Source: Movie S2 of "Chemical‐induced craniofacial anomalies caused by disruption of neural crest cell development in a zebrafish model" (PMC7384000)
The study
The authors expose wild-type zebrafish embryos (RIKEN WT) to 12 chemicals known to be teratogens in mammals, starting at 4 hours post fertilization (hpf) after removing the chorion and replacing the medium daily. They examine the head skeleton, eyes, otic vesicles, heart and gene expression.

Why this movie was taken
It belongs to a set of heart recordings at 72 hpf, one for each treatment. This embryo received only DMSO, the vehicle used to dissolve several of the chemicals; the DMSO concentration is not stated. The movie is a single bright-field view from a stereomicroscope, without fluorescent markers; colours are not reporters. Embryos in the set were embedded in 3% methylcellulose. The zebrafish heart has one atrium and one ventricle; the authors used such movies to measure their size and to count beats in a 10-second window. There is no printed clock or scale bar, and the frame interval is not stated; many frames are duplicates.

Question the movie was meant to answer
What do the form and beating of the heart look like in an embryo given vehicle alone?

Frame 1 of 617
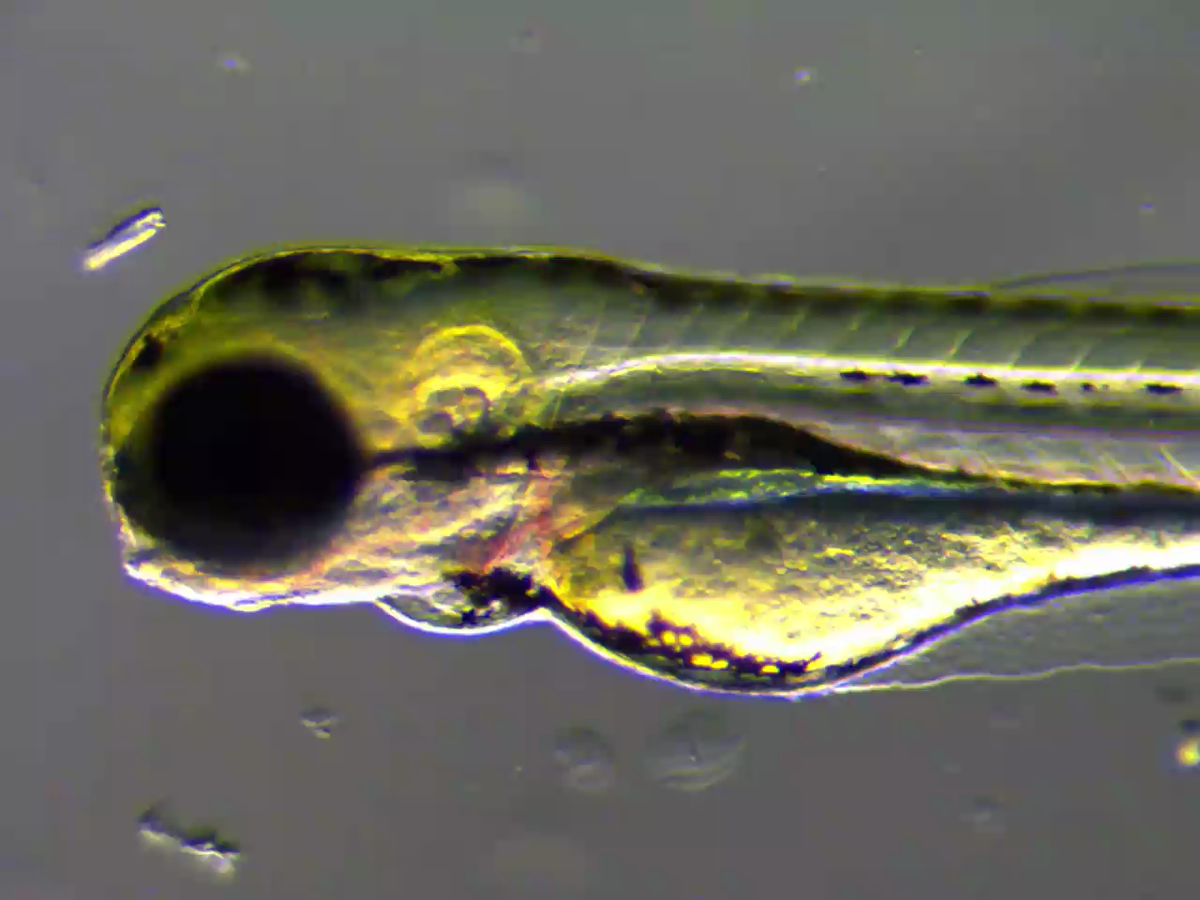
This zebrafish embryo, about three days old, already drives its circulation with a two-chambered heart, tucked between the lower jaw and the yolk. Blood returning through the veins enters the atrium, which contracts first and fills the ventricle; the ventricle then ejects it through the outflow tract toward the gill arches and body. In zebrafish generally, pacemaker cells at the venous inlet start each beat, a delay at the atrioventricular canal keeps the chambers in sequence, and the valves there are still maturing. Teratogens can disturb looping, chamber growth or rhythm, so this vehicle-only embryo supplies the baseline for DMSO.

The embryo looks well formed: it has a heavily pigmented eye, an otic vesicle with internal structure, regular muscle segments and a substantial yolk reserve. The pericardium makes only a shallow bulge beneath the heart, so there is no obvious edema, the fluid build-up that often accompanies poor cardiac function. A haemoglobin-tinted streak slanting down to the back of the heart is probably blood in the venous inflow or atrium. Melanophores hide part of the heart, making the chamber borders hard to trace, and one frame cannot show the phase of the beat or whether blood is moving.

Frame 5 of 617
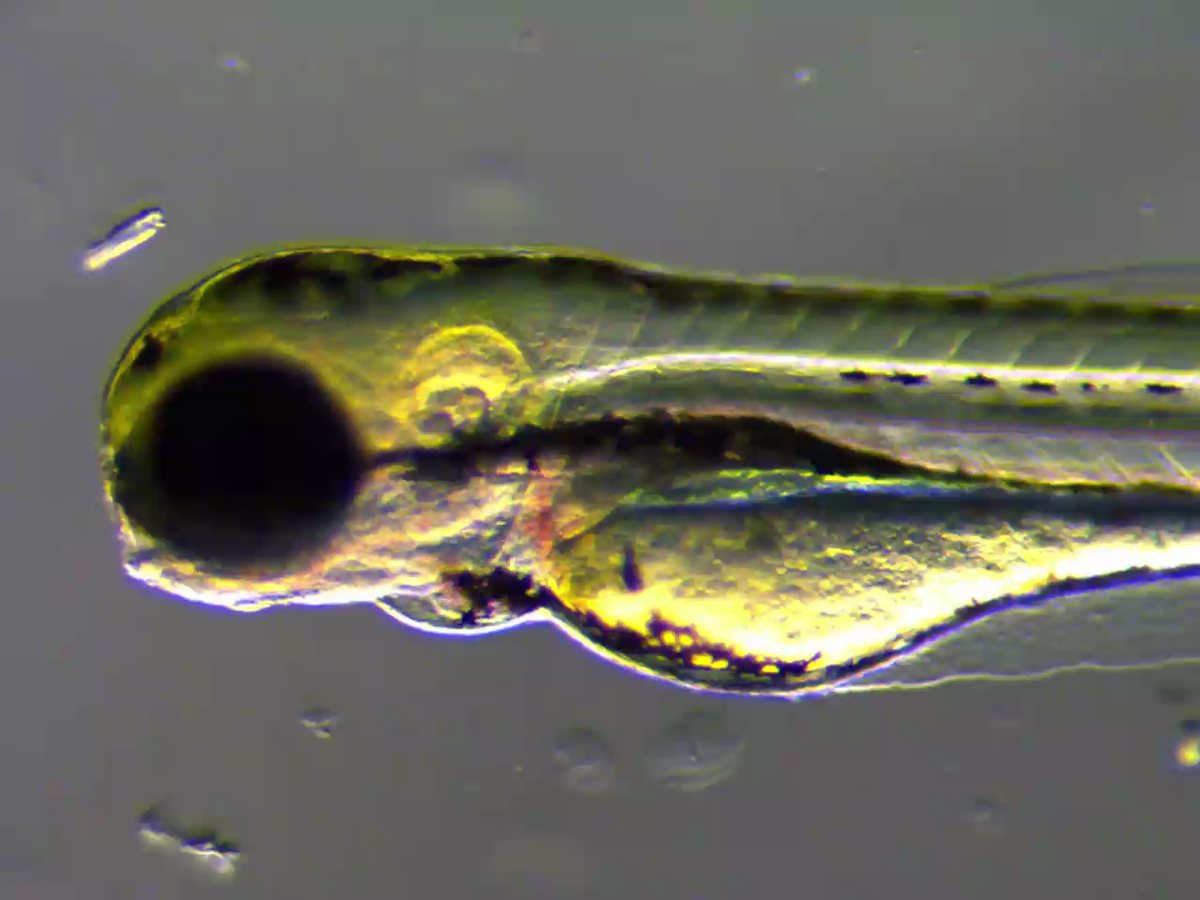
The atrium is emptying into the ventricle, the first half of a heartbeat. The blood-filled streak splits into two parts that behave differently. Its lower, forward part, just above the melanophores, narrows and then loses its haemoglobin tint, as expected if the atrial wall squeezes its blood onward. As it pales, a faint pinkish tint appears in the ventricle within the pericardial bulge, consistent with filling through the atrioventricular canal. The upper part, along the front of the yolk, stays tinted and even looks denser, so it is probably the venous inlet, where returning blood waits for the atrium to relax. Some backflow from the atrium could add to it, but these frames cannot show flow direction there.

The eye, otic vesicle and muscle segments stay still, so this is cardiac motion rather than a body twitch. The heart in this DMSO embryo is therefore contracting and moving blood; rate and regularity need more beats.

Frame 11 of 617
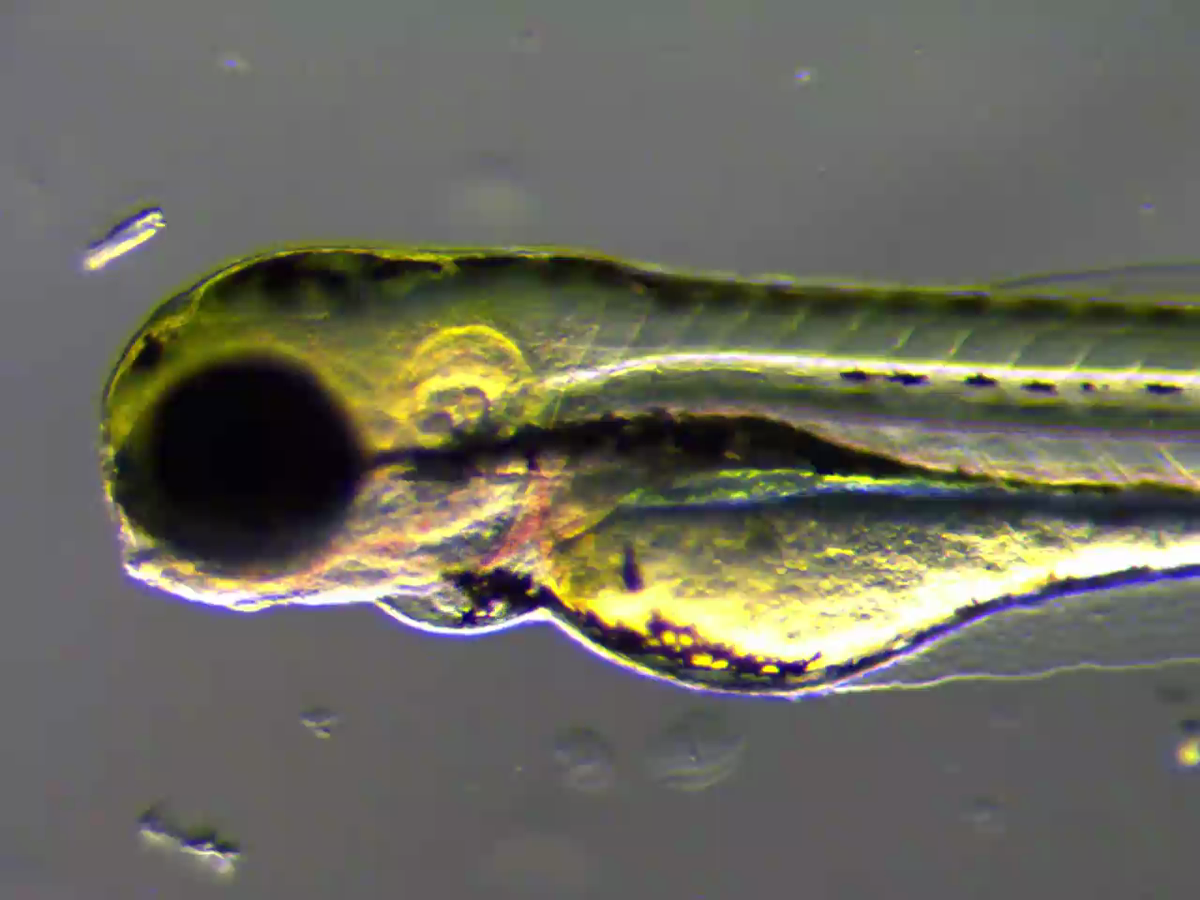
The atrium has relaxed and is refilling, while the ventricle probably empties, which is the second half of the heartbeat. The tint returns to the streak from the inlet end and then reaches down to the melanophores again, while the lower end of the dense blood column along the front of the yolk pales. This handover supports the earlier reading that blood waits at the venous inlet and enters the atrium once its wall relaxes.

The ventricle's faint tint fades as the atrium fills, as expected if it ejects its blood into the outflow tract. Melanophores hide much of that chamber, so its wall shortening and valve closure cannot be seen clearly.

The atrium is not yet as full as at the start: its forward end, beside the melanophores, still lacks the tint it had before the contraction. This DMSO embryo has therefore shown atrial emptying, ventricular filling and the early part of atrial refilling, but not quite one whole cycle. The length of a beat, and its regularity, still need more of the recording.

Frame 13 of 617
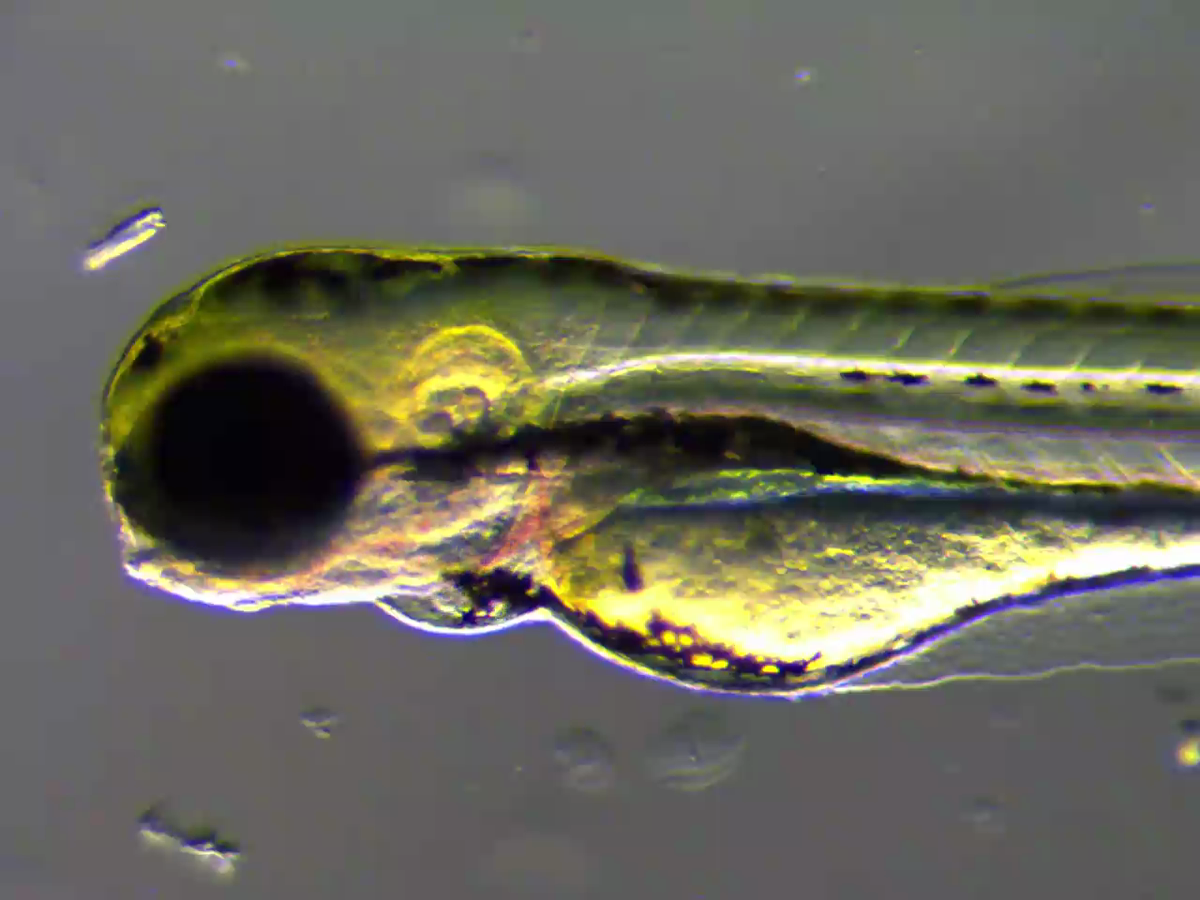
The heart shows no visible change over this short step: the atrium stays partly refilled, with its haemoglobin tint reaching down to the melanophores, and the ventricle in the pericardial bulge stays pale. The next atrial contraction has not visibly begun.

The blood column at the inlet is also unchanged, and even the fine texture of the blood is the same, which moving red cells would not allow. The image is therefore almost certainly repeated. The recordings of the untreated control and of another treated embryo from the same set stand still at this same point, which no heart rhythm would explain. The stillness is not evidence of a pause, of late filling or of slowed rhythm in this DMSO embryo.

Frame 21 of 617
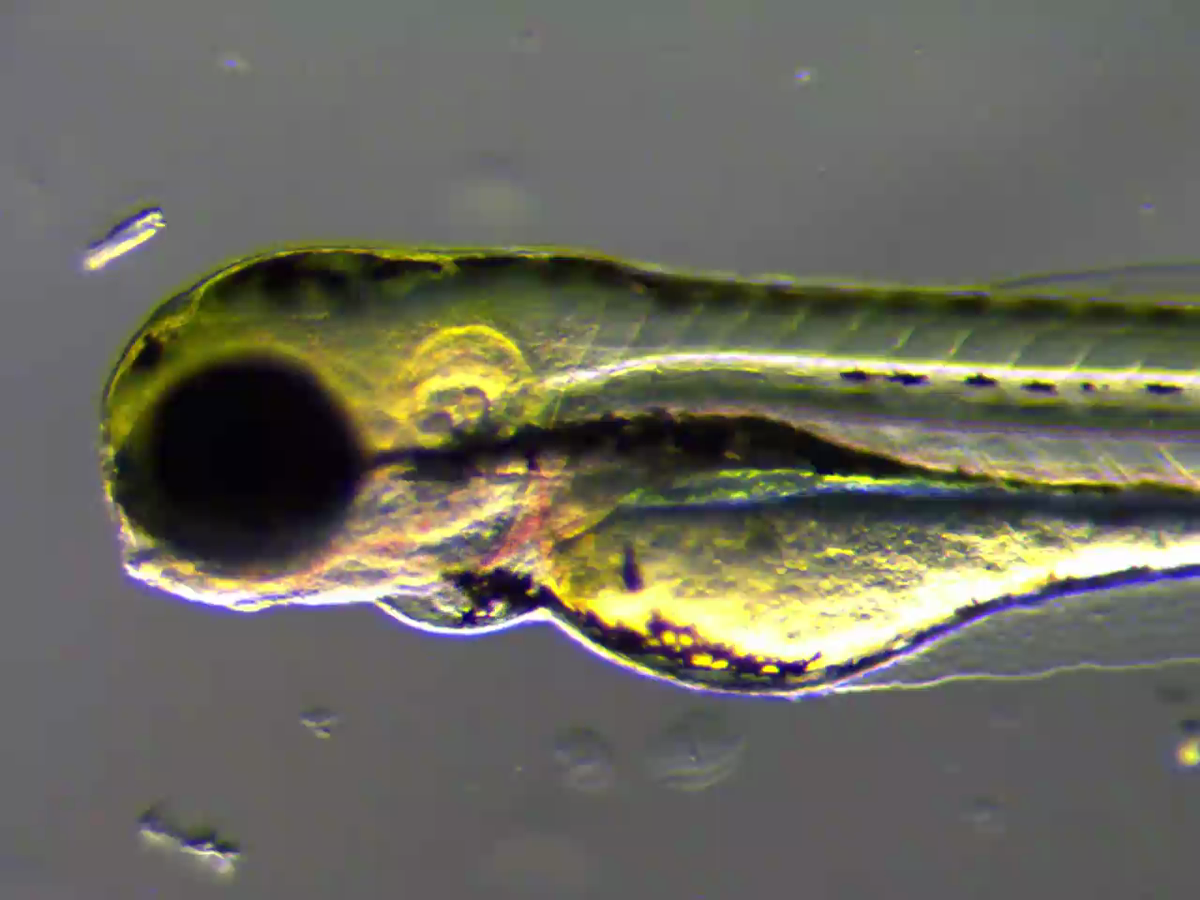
The heart looks the same at the end of this interval as at its start. The atrium is still partly refilled down to the melanophores, blood still stands at the venous inlet, and the ventricle remains pale inside the shallow pericardial bulge. No new atrial contraction occurs in the images.

This is one held image rather than a resting heart. No intermediate frame shows an emptying, so a complete beat has not slipped by between matching end points, and blood in a living heart would shift at least slightly even between beats. The untreated control and another treated embryo in the set are frozen at the same place in their own recordings, so the hold comes from the recording and not from delayed pacemaker firing or blocked conduction. This stretch gives no rate or rhythm for the DMSO embryo, and the beat in which it falls cannot be timed.

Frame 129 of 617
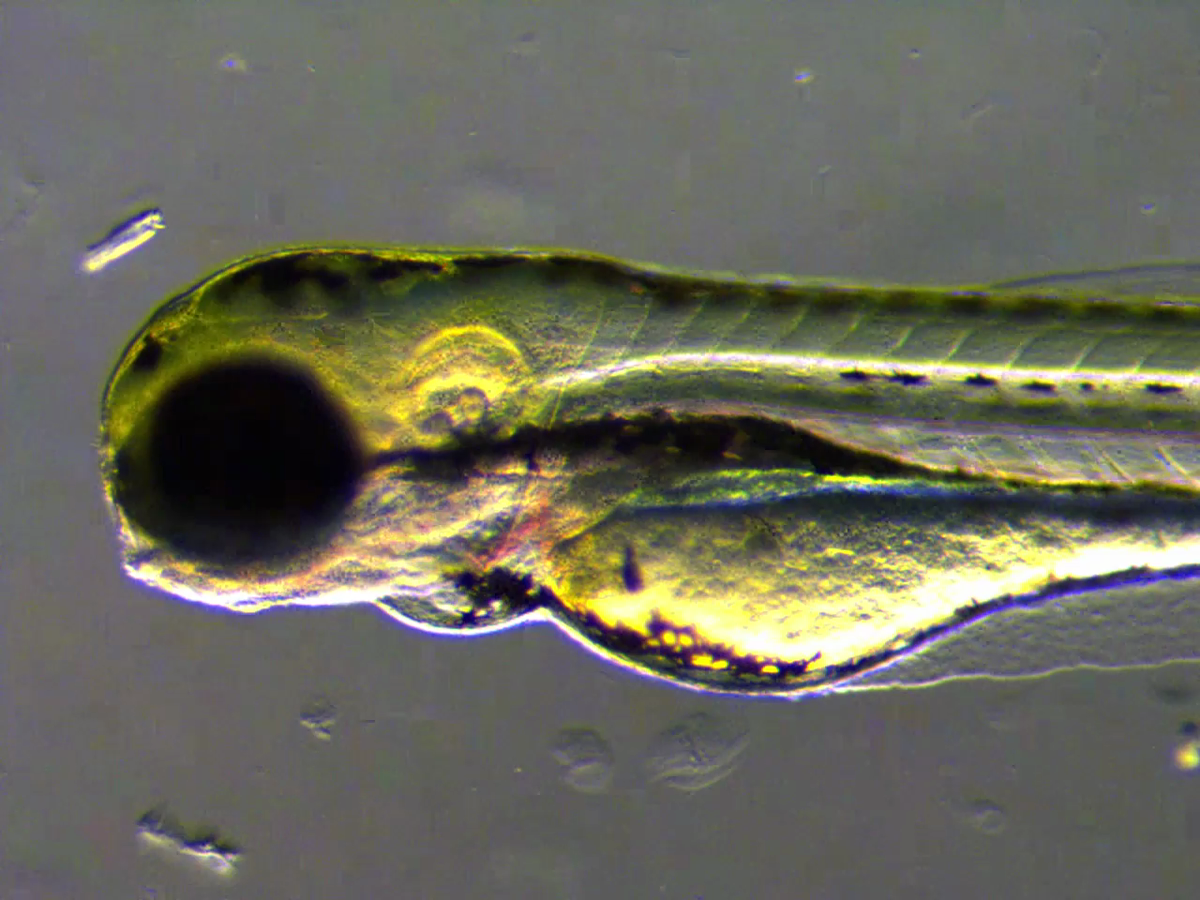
Several beats later, the heart still passes blood from atrium to ventricle in the same order. The atrium stays filled for much of the cycle, then empties quickly. The part nearest the inlet clears first, leaving tint just above the melanophores; that also vanishes as a haemoglobin-tinted patch appears in the ventricle, inside the pericardial bulge. Clearing from the inlet forward is what a contraction wave started by pacemaker cells at the venous pole would produce. Blood meanwhile bunches at the venous inlet. The ventricular patch then fades, consistent with ejection, while the streak lengthens back toward the melanophores as the atrium refills.

This beat spans about twenty frames. The atrium has emptied five times since the held image, at intervals of roughly eighteen to twenty-four frames, and the ventricle filled each time, so atrioventricular conduction is coordinated beat for beat.

The pericardium remains shallow, with no sign of fluid build-up, and the filled atrium reaches as far as before. The DMSO embryo thus shows sustained pumping without visible decline, though a rate in beats per minute needs the frame interval.

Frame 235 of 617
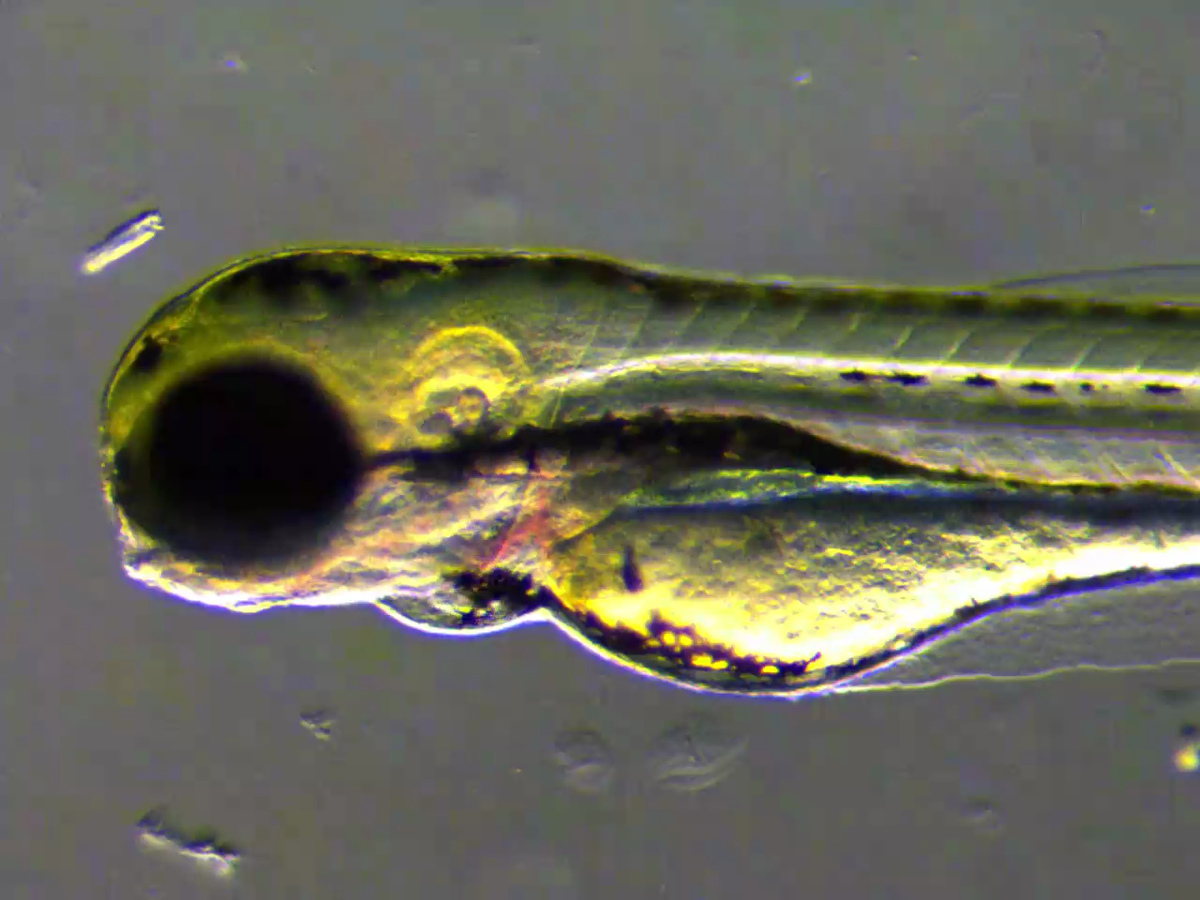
The heart keeps the same two-step beat, five cycles further on, with no sign of fatigue or faltering conduction. The atrium empties fast: its blood draws down to just above the melanophores, then disappears within a few frames as a haemoglobin-tinted patch appears in the ventricle. That patch dims a little while the atrium is still empty and blood is still bunched at the venous inlet, then fades as the atrium refills. The short hold fits the ventricle finishing its filling and beginning to contract after the atrioventricular delay, although most of its wall is still hidden.

The five beats come eighteen to twenty-four frames apart, a spread partly set by each image being held for about three frames. Pacemaker firing is therefore steady within that limit, and every atrial contraction is relayed to the ventricle, with no dropped or extra beat.

The pericardial bulge remains shallow and the refilled atrium reaches as far as before, so neither fluid build-up nor progressive chamber swelling is visible. This remains a stable baseline for vehicle alone; whether its rate is normal still depends on the missing frame interval.

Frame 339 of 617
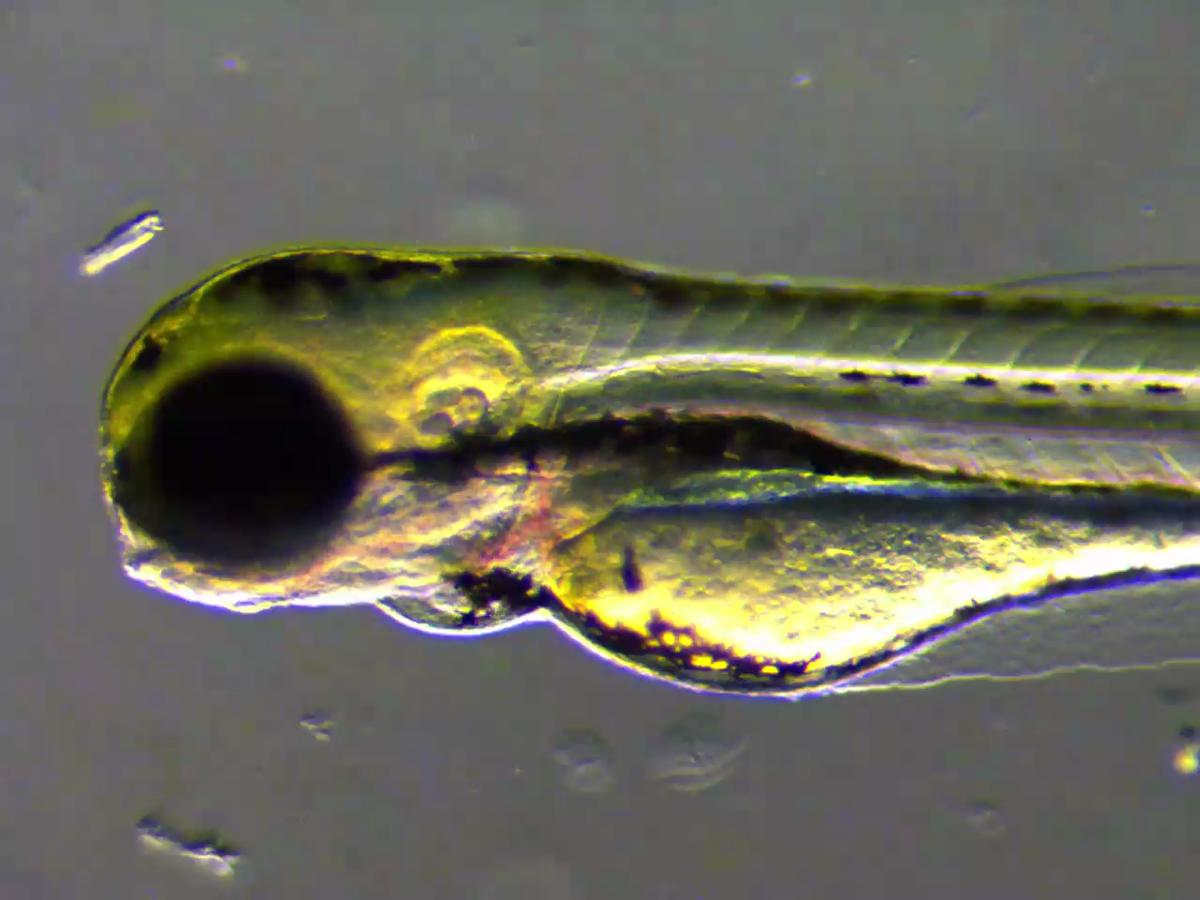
The heart is still beating in the same order. The atrium is squeezed nearly empty within a few frames, its blood thinning to a line above the melanophores as a haemoglobin-tinted patch appears in the ventricle. Blood meanwhile gathers at the venous inlet. The ventricular patch then fades in the same few frames in which the atrium refills down to the melanophores, where its tint stays and deepens for the rest of the cycle. This overlap is what alternating chambers should give: the ventricle ejects while the relaxed atrium takes in the waiting venous blood.

Five more beats have passed, again about twenty frames apart, and each atrial emptying was followed by ventricular filling. Pacemaker rhythm and atrioventricular conduction are steady as far as these images resolve them.

The shallow pericardium and the atrium's reach when filled are unchanged, so this vehicle-treated embryo shows no visible edema or atrial swelling. Ventricular size remains hidden by pigment.

